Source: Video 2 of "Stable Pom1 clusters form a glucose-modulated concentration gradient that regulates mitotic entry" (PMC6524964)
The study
The authors use TIRF microscopy and biochemistry to examine how Pom1, a kinase found at the cell cortex and most abundant at cell tips, is organised and how it acts on the cell-size pathway controlling entry into mitosis in Schizosaccharomyces pombe.

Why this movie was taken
It is a cell-free test; there are no cells in view. Detergent extract (Triton X-100) from yeast expressing Pom1 tagged at its own gene with mNeonGreen was added to an artificial supported lipid bilayer of phosphatidylcholine and phosphatidylserine on a coverslip. Green is Pom1-mNG; TIRF excites only fluorophores close to the coverslip, so it favours signal at or near the bilayer. Single panel, one channel. The caption gives 200 ms exposures with 200 ms between frames; the printed clock runs from 0.00 to 55.08 s, which suggests about 0.5 s per distinct frame. Many frames in the file are repeats. Scale bar 1 µm.

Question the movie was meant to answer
How does Pom1 from cell extract behave at a simple lipid membrane outside the cell, in its form, its position and its changes over time?

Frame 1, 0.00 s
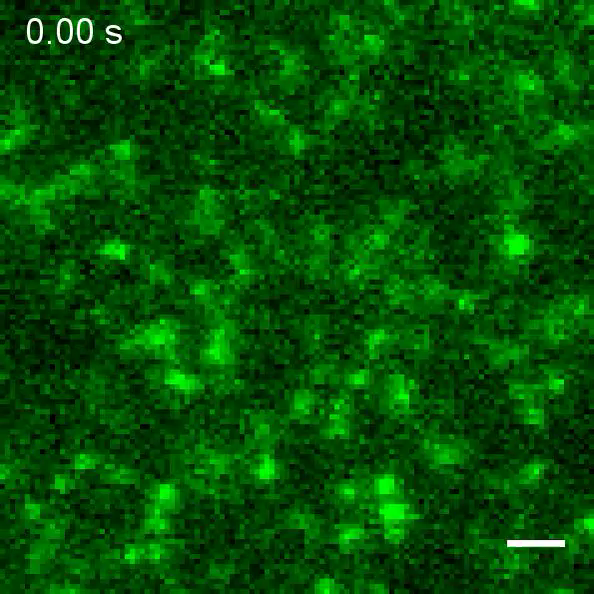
Pom1 is already present at the artificial membrane as discrete, unevenly loaded assemblies. Pom1-mNG forms scattered puncta over a dimmer haze, with no cell tip or cortex to place them. The brightest puncta probably hold several kinase molecules, though without a single-mNeonGreen calibration the copy number is unknown. Most are near the diffraction limit, so their true size is hidden; the elongated patches could be neighbouring clusters or particles moving during the exposure.

In fission yeast, other work shows that Tea4 brings the phosphatase PP1 to cell tips, where dephosphorylated Pom1 binds anionic lipid. Autophosphorylation then weakens binding and helps release it, keeping cortical Pom1 richest at the tips. Pom1 inhibits Cdr2, a kinase in nodes at the cell middle that restrains Wee1 and so promotes mitotic entry.

Here the bilayer supplies only phosphatidylcholine and negatively charged phosphatidylserine. The extract may still carry Pom1's partners, regulators and detergent-solubilised material, so this tests independence from cell architecture, not from every other protein. One frame cannot separate bound clusters from particles passing just above the bilayer, nor show whether clusters formed there or came preassembled from the extract. Dwell time, movement and brightness changes at individual puncta will be the test.

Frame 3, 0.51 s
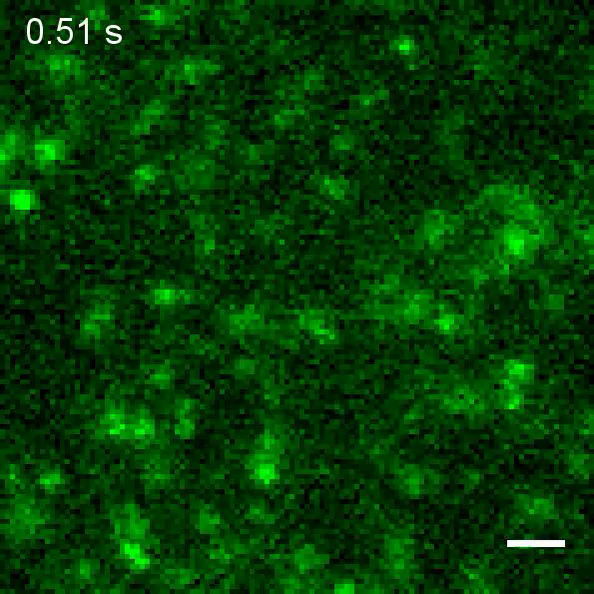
Most Pom1 assemblies are mobile or short-lived at the bilayer, while a few hold their place. Over half a second, nearly all the bright puncta in the lower part of the field disappear from their positions and others appear elsewhere, but two there and another toward the right stay put within about a punctum's width. Photobleaching cannot explain new bright sites.

The displaced clusters may have slid along the fluid lipid, or detached while others landed; moves approaching the spacing between puncta make individual matches unsafe. Many still look compact in a 200 ms exposure. A freely diffusing particle would usually blur or leave the thin TIRF layer in that time, so the membrane is probably slowing them at least briefly, which weakens the idea that all are just passing above it.

The steady puncta could be firmly bound clusters, or ones caught at a bilayer defect or on bare glass. The total signal falls by about a quarter in this one step, the haze as much as the puncta. Bleaching, loss of Pom1 near the surface or a settling of the illumination could each cause that, so it does not by itself show net release.

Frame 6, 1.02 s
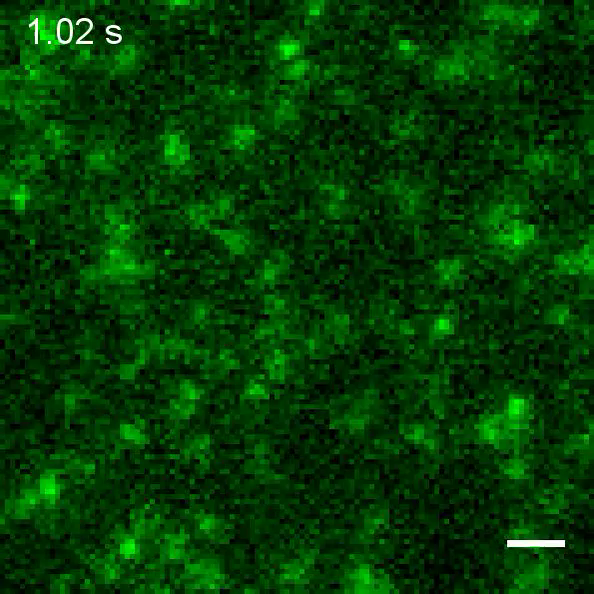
Pom1 assemblies keep turning over at the bilayer, but a minority now appear held in place. At least six bright puncta (near the upper edge, at the left edge, three on the right and one at lower left) stay within about 0.15 µm of their earlier positions. At this density, roughly one such match would be expected by chance, so some clusters probably remain bound for half a second or more. Most others do not persist: the bright neighbour of the left-edge punctum is gone, while new puncta appear to its right and higher up.

The left-edge cluster is clearly dimmer though it has hardly moved. It could have lost kinase molecules, bleached, tilted away from the TIRF layer or been replaced; one step cannot show disassembly.

Several new signals are broad and faint, probably fast-moving or slightly raised particles. The earlier argument that the membrane slows Pom1 therefore applies best to the compact, persistent puncta. After its initial drop, the overall signal is nearly level over this half-second.

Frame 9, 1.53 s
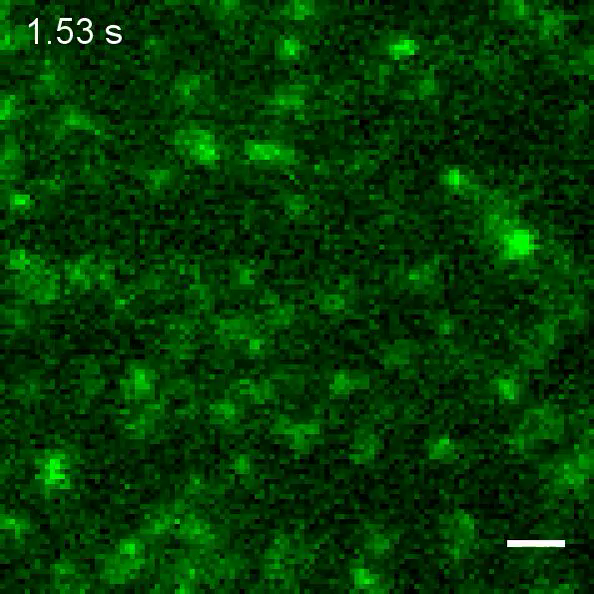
Some Pom1 clusters stay at the bilayer while others move across it. Two puncta near the upper edge, a small one at the left edge and one at the lower edge are again within about 0.1 µm of their positions, strengthening the case that some are held. The right-hand upper-edge punctum brightens, so holding position does not mean fixed content or height.

Two signals in the upper left are now short streaks nearly 1 µm long, about 0.4 µm from the nearest earlier puncta. If each is one cluster moving during its exposure, its diffusion is probably a few tenths of a µm²/s, plausible for protein on fluid lipid and slow for a free particle. Neighbouring clusters could look similar.

One right-hand cluster becomes much brighter, with a diffuse trail beside it. It has stayed within about 0.1 µm of the same spot since 0.00 s, so this is a change at a held site rather than a new arrival there. It may have gained Pom1, merged with a neighbour or settled closer to the bilayer; one step cannot establish assembly.

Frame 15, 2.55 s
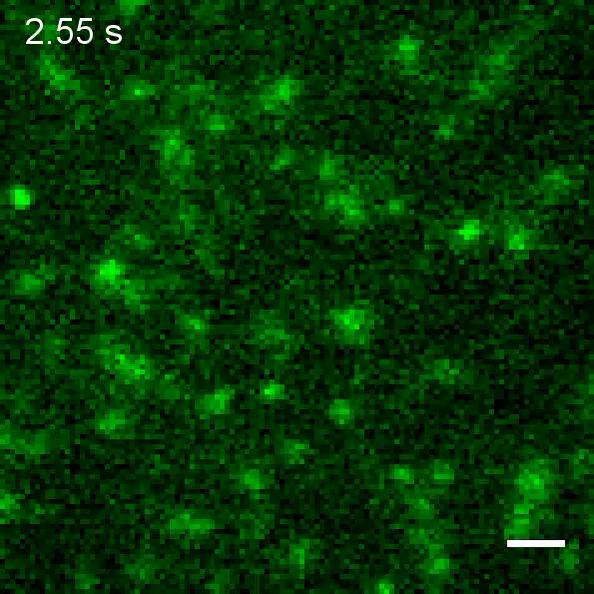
Pom1 clusters differ in how long the bilayer holds them, and a held cluster's signal can rise or fall. The right-hand upper-edge punctum and the small left-edge one remain within about 0.1 µm for the whole second, so these two have probably been retained for at least 1.5 s. The left-edge one also brightens and sharpens, through added Pom1 or closer seating on the lipid. The other upper-edge punctum is gone, so holding is temporary for some.

The bright right-hand cluster stays bright and broadens, then dims in place as a second punctum appears about 0.8 µm away. It may have shed Pom1 or split, but a nearby punctum vanishes in the same step and could simply have moved there. In the lower left, a bright cluster dims and shifts slightly before disappearing, which fits detachment or disassembly. Bleaching or diffusion away could look the same. New signals appear elsewhere, but the overall signal is about a tenth lower than a second ago and a third below the start, so they do not fully offset release, bleaching or both.

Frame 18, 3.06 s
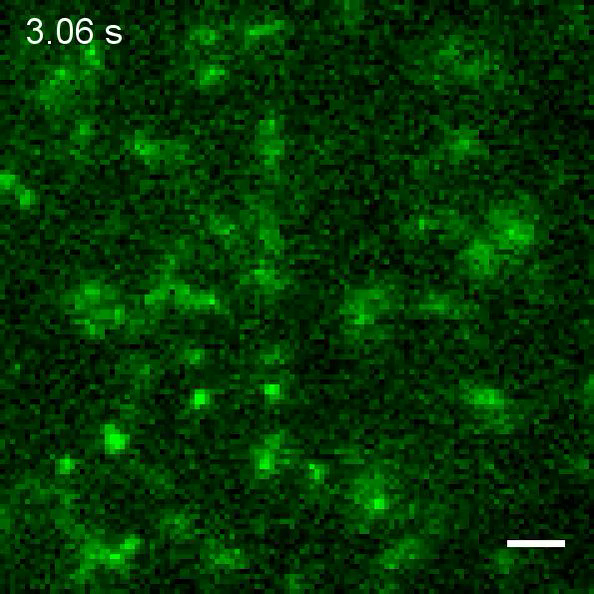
Pom1's residence on the bilayer is finite even for its better-held clusters. The right-hand upper-edge punctum, retained for at least 1.5 s, is gone, which fits release, although bleaching or lateral escape could look the same. The left-edge cluster remains within about 0.1 µm but dims, and a second signal appears beside it. A small punctum left of centre keeps both its place and its compact shape.

Elsewhere, Pom1 looks more mobile. The bright cluster in the left half disappears, and a patch about 1 µm wide appears roughly 0.6 µm away; nearby is a branched signal. These are probably clusters wandering during the exposure, or several paths overlapping, rather than a filament or new assembly. Such spreading again suggests diffusion of a few tenths of a µm²/s, though raised particles could also look broad.

In the lower left, two bright, compact puncta lie about 0.3 µm from earlier, dimmer ones. They may be the same clusters slowed by firmer binding, or new arrivals.

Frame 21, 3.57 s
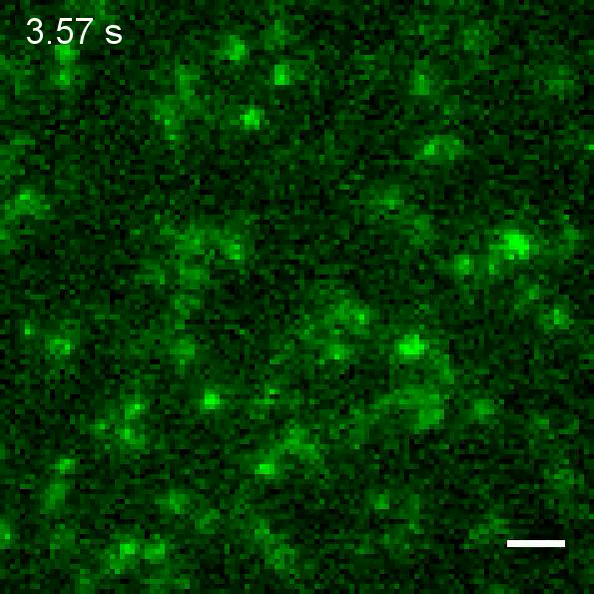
Pom1 clusters seem to loosen and tighten their hold at the bilayer. A bright, compact punctum in the lower left gives way to a dimmer, branched signal, as if a slowed cluster began wandering, though detachment beside new arrivals fits too. The opposite occurs on the right, where a broad patch becomes bright and compact. It does so within about 0.1 µm of the spot where the right-hand cluster has sat since 0.00 s. That looks more like Pom1 being recaptured or reseated at a fixed place than a cluster slowing at random.

Right of centre, a bright cluster appears more than 0.8 µm from any clear earlier punctum. It could have landed from the extract, but diffusion of a few tenths of a µm²/s covers roughly that distance in half a second, so landing is not proven. The broad haze just below it may be its path or another mobile particle.

A few puncta at lower left and below centre stay within about 0.1 µm, but one of the two compact puncta left of centre nearly fades away in place. This fits release, loss of subunits or bleaching. Arrivals and losses roughly balance over this half-second.

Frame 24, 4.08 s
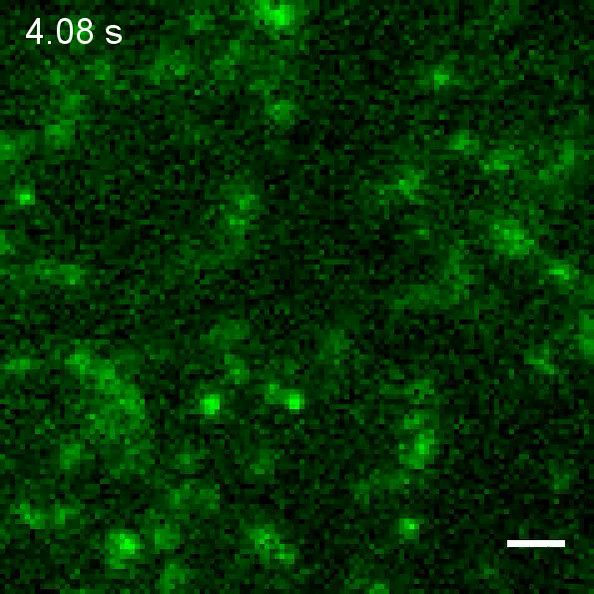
Most Pom1 clusters keep relocating or leaving, while a few stay held and change in signal. The compact punctum left of centre and the bright lower-left cluster remain within about 0.1 µm, and the latter brightens, so it has gained Pom1 or settled closer to the lipid. The large right-hand cluster dims and spreads almost in place, probably by loosening its hold or losing subunits; bleaching alone would not broaden it.

The cluster right of centre that appeared last frame is gone, consistent with brief binding or a move beyond safe matching. A smaller punctum above and to its right gives way to a faint arc about 1 µm long, probably a cluster released to wander.

Below centre, an elongated signal keeps nearly the same place and orientation, suggesting two held neighbours, so not every elongated signal is a diffusion path. On the left, a 2 µm-long haze is too extensive for one cluster diffusing at a few tenths of a µm²/s; several paths, or faster particles, probably overlap.

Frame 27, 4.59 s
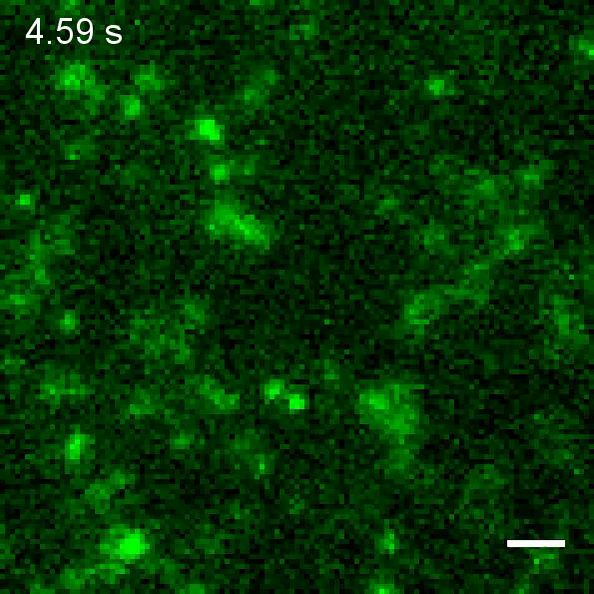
Pom1 probably keeps landing on the bilayer while a held minority stays bound. In the upper left, a bright, compact cluster appears more than 1 µm from any clear earlier signal. At a few tenths of a µm²/s, few clusters would travel that far in half a second, so arrival from the extract is more likely here than for the cluster seen at 3.57 s. A smaller punctum just below it could have come from the neighbouring diffuse signal.

The left-edge cluster, the bright lower-left one and the close pair left of centre stay within about 0.1 µm. The lower-left cluster and the pair's dimmer member brighten, so retention still allows gain of Pom1 or closer seating on the lipid. A bright punctum beside the pair gives way to a faint, elongated signal, which fits either loosening or loss.

Right of centre, a broad patch and a roughly 2 µm band probably reflect mobile clusters and, in the band, overlapping paths. The overall signal is level over this half-second but about a third below the start.

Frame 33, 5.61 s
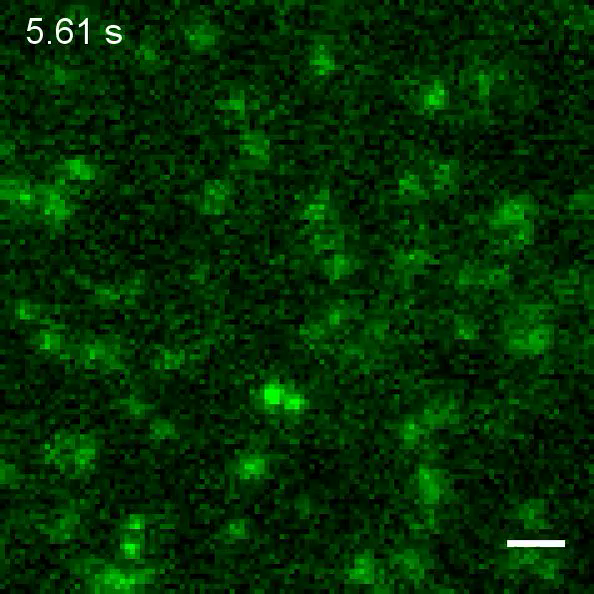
Pom1's retention depends on the individual cluster, from about a second to several. The upper-left cluster that probably landed by 4.59 s held its place for at least another half second, dimmed, and is now gone. That brief stay fits binding then release, though escape along the lipid or bleaching remains possible. By contrast, both members of the pair left of centre stay within about 0.1 µm, one since 4.08 s and the other at a spot first occupied about 3 s ago, with a dip on the way. The left-edge cluster persists among newly brightened neighbours.

The bright lower-left cluster broadened and is compact again, still within about 0.1 µm of a spot occupied in nearly every sample since 0.00 s. A second small punctum and a separate patch below now lie beside it; these may be Pom1 it shed, but haze was already there, so arrivals could explain them. Above it, a compact cluster dims, then gives way to a patch about 0.9 µm wide, probably loosening its hold and wandering. Conversely, below the pair a faint punctum brightens near its place, through Pom1 gain or closer seating.

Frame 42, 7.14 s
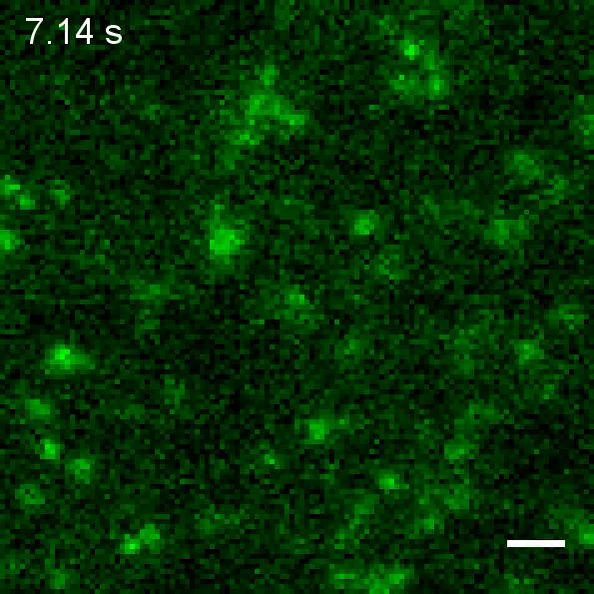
Pom1's hold on the bilayer ends for some clusters, while a vacated spot is filled again. The pair left of centre dimmed in place over half a second and then left, after about 2 s for one member and 3.5 s for the other. Release or loss of kinase fits, with bleaching possible. A third punctum appeared beside it as it dimmed; the punctum now to the pair's lower right may be that cluster moving in short steps.

Near the top right, a bright punctum appears at 6.12 s within about 0.05 µm of where the right-hand upper-edge cluster was lost after 2.55 s, and stays. So close a return is unlikely by chance and points to a local trap, such as a bilayer defect. A neighbour about 0.8 µm away persists beside it, so the elongated signal there is probably two clusters.

The left-edge site has been occupied for more than 6 s, its signal rising and falling, as one firmly bound cluster or successive ones. The compact lower-left punctum also keeps its place. In the upper middle, a 2 µm haze gave way to compact puncta and then a branched patch, consistent with clusters slowing and wandering again, or with turnover.

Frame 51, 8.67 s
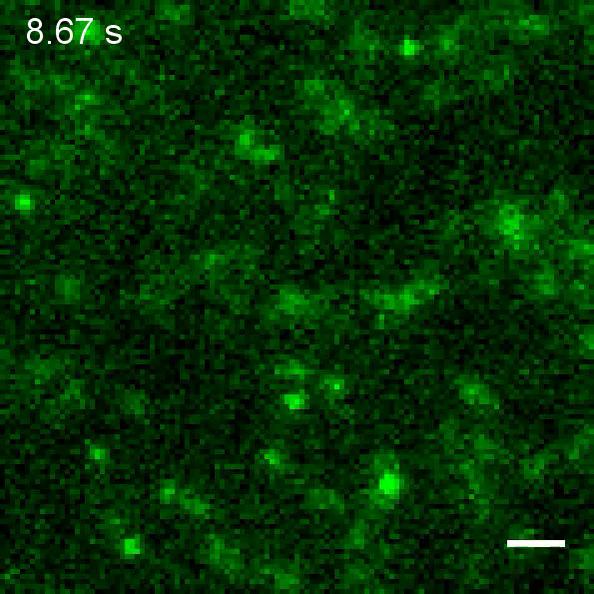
Pom1 shows two behaviours on the same lipid: a few clusters stay anchored while most of their neighbours turn over. Four compact puncta (near the top right, at the left edge, at lower left and below right of centre) keep their places within about 0.1 µm for 1.5 s, too many to be chance matches. Only the upper member of the top-right pair is firmly held; the other is gone within half a second.

Left of centre, a bright, compact cluster appears at 7.65 s and stays through 8.67 s within about 0.1 µm of the spot one member of the earlier pair left by 6.63 s. Like the top-right return, this suggests that particular spots on the bilayer catch Pom1 repeatedly.

The punctum below right of centre dims, then roughly doubles in brightness in place with a diffuse signal beside it. It may have captured a mobile cluster or settled closer to the lipid.

Higher up, a bright cluster gives way to two dimmer puncta about 0.7 µm away on either side, which fits splitting, but movement plus a new arrival is equally possible. Nearby, a compact cluster becomes a broad patch, probably loosening its hold and wandering. The overall signal is level over this interval.

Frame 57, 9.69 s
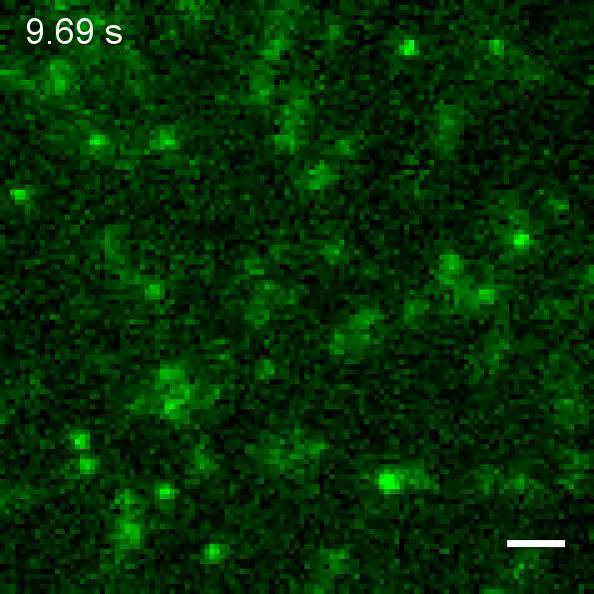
Pom1 is being caught and loosened at the bilayer while a few clusters stay anchored. The top-right punctum, the one below right of centre and a smaller one at lower left keep their places within about 0.1 µm through the second. The cluster below right of centre stays bright beside diffuse signal; its small dip midway is too slight to count as loss and recovery.

On the right, a broad patch shifts about 0.2 µm and then becomes a compact punctum, probably a mobile cluster slowing. It settles within about 0.1 µm of the spot the right-hand cluster held until about 5 s, so the same place seems to have caught Pom1 again. Conversely, a compact punctum below centre holds for half a second, then gives way to a patch more than 1 µm wide. A similarly broad patch appears on the left where the bilayer had been nearly dark, probably recent landing.

The lowest-left anchored cluster has left its place, which had been occupied in nearly every sample for almost 9 s, so its retention was finite. The left-edge signal dims, then rebrightens about 0.15 µm away, suggesting slow creep or replacement rather than rigid attachment.

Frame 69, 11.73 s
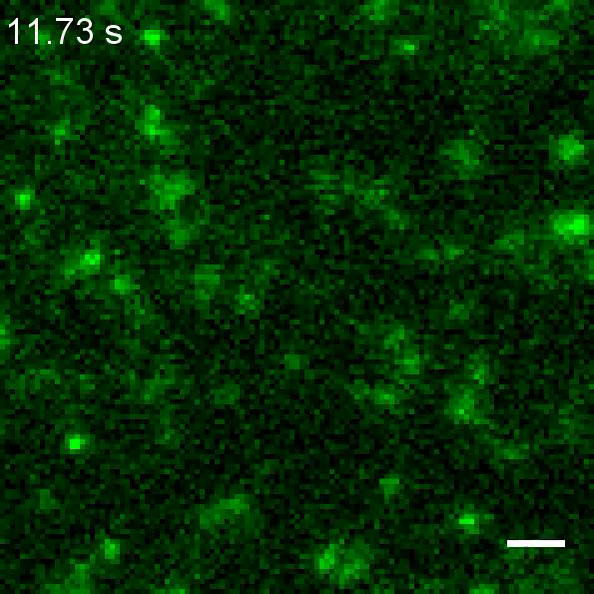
Pom1 adds a new anchored cluster while others are held, loosened or depleted. In the upper left, a compact punctum appears by 10.20 s and stays within about 0.1 µm through 11.73 s. It probably landed from the extract and bound promptly, although the printed clock hides nearby membrane from which it could have moved.

One top-right punctum and the upper of the two close lower-left puncta hold for the full two seconds. The lower-left one falls to about half its brightness and then fully recovers, so its loss of signal was not simply bleaching. The left-edge cluster also persists, creeping less than 0.1 µm.

The bright cluster below right of centre keeps its place but loses about half its signal within half a second, then stays near that lower level. A step followed by a plateau fits loss of part of its kinase, or departure of a second cluster that had overlapped it; steady bleaching would be more gradual. Left of centre, another held cluster brightens, broadens to about 1 µm, then disappears as two puncta appear farther left. A mobile cluster may have joined it before loosening, but overlapping clusters and new arrivals could look the same.

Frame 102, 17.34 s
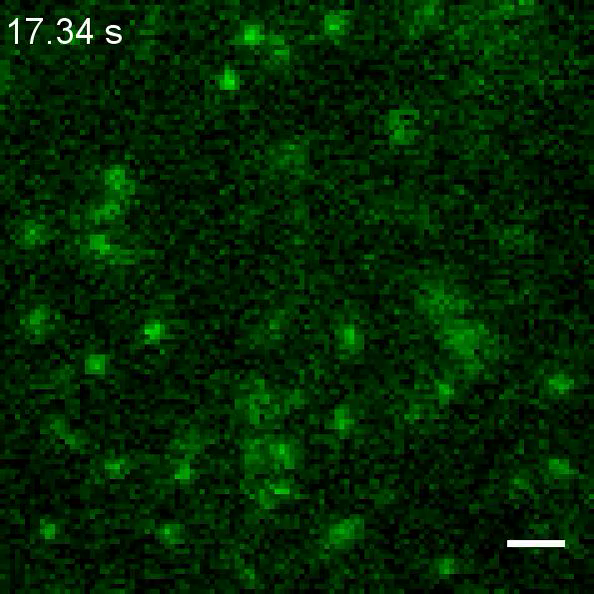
Pom1's hold on the bilayer turns out to be finite even at its longest-occupied site. The left-edge cluster stays within about 0.1 µm in every sample until 16.83 s, when it is dimmer, and is gone by 17.34 s after about 16 s of continuous occupancy. A dim signal about 0.6 µm away could be the cluster creeping off or another one. Release fits, and so does bleaching.

On the right, at the spot that has already held Pom1 twice, a cluster brightens and enlarges nearly in place by 14.28 s, then is faint and diffuse a second later. It probably gained Pom1 or merged with a neighbour, then shed or loosened it; bleaching would not cause the earlier rise.

The lower-left site loses its compact punctum by 13.26 s, yet one reappears there at 16.32 s. Given similar returns at other spots, recapture at a bilayer defect is more likely than chance. New clusters near the upper edge hold for about a second (13.26–14.28 s and 16.32–17.34 s), so binding continues as older clusters leave. Even so, the overall signal has kept sinking, to less than half its starting level, through bleaching, net release or both.

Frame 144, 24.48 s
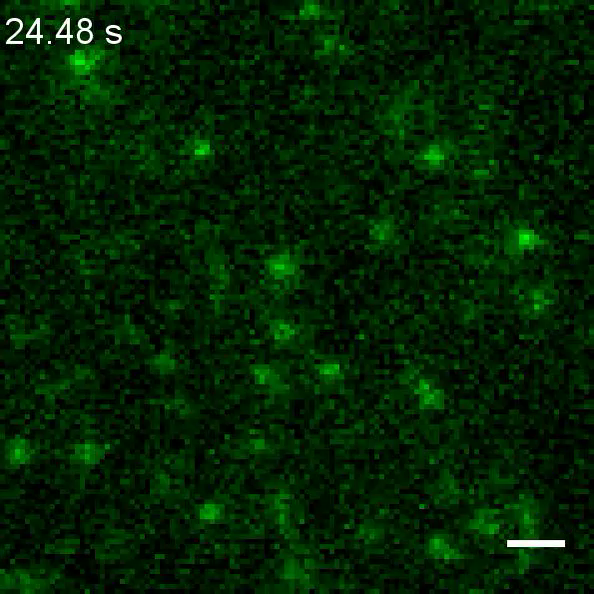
Pom1 clusters are caught at the bilayer in bouts, then leave; none of those present at 17.34 s can be followed to 24.48 s. For the first second few puncta keep their place, but between 21.93 and 22.95 s at least five compact ones stay within about 0.1 µm, well above the chance expectation. Two are at upper left, and one each at upper right, right of centre and lower left. By 24.48 s only the lower-left one remains. Its spot has been filled since 18.36 s, about 6 s with two single-sample gaps, so it is either one cluster that loosens and reseats or a place that catches several in turn. Another lower-left spot, filled at 11.73 and 16.32 s, is briefly bright again near 19.5 s.

The cluster right of centre is broad beside diffuse signal at 20.91 s, then sharpens and creeps about 0.1 µm per second. That probably means tighter binding with residual drift, since a rigidly stuck particle should not creep. Nearer the centre, a large, bright cluster appears by 22.95 s and is gone by 24.48 s. It could be merged or newly landed Pom1 that then dispersed or detached; bleaching explains only the loss.

The current frame is sparser and the overall signal lower still, but new puncta show binding probably continues.

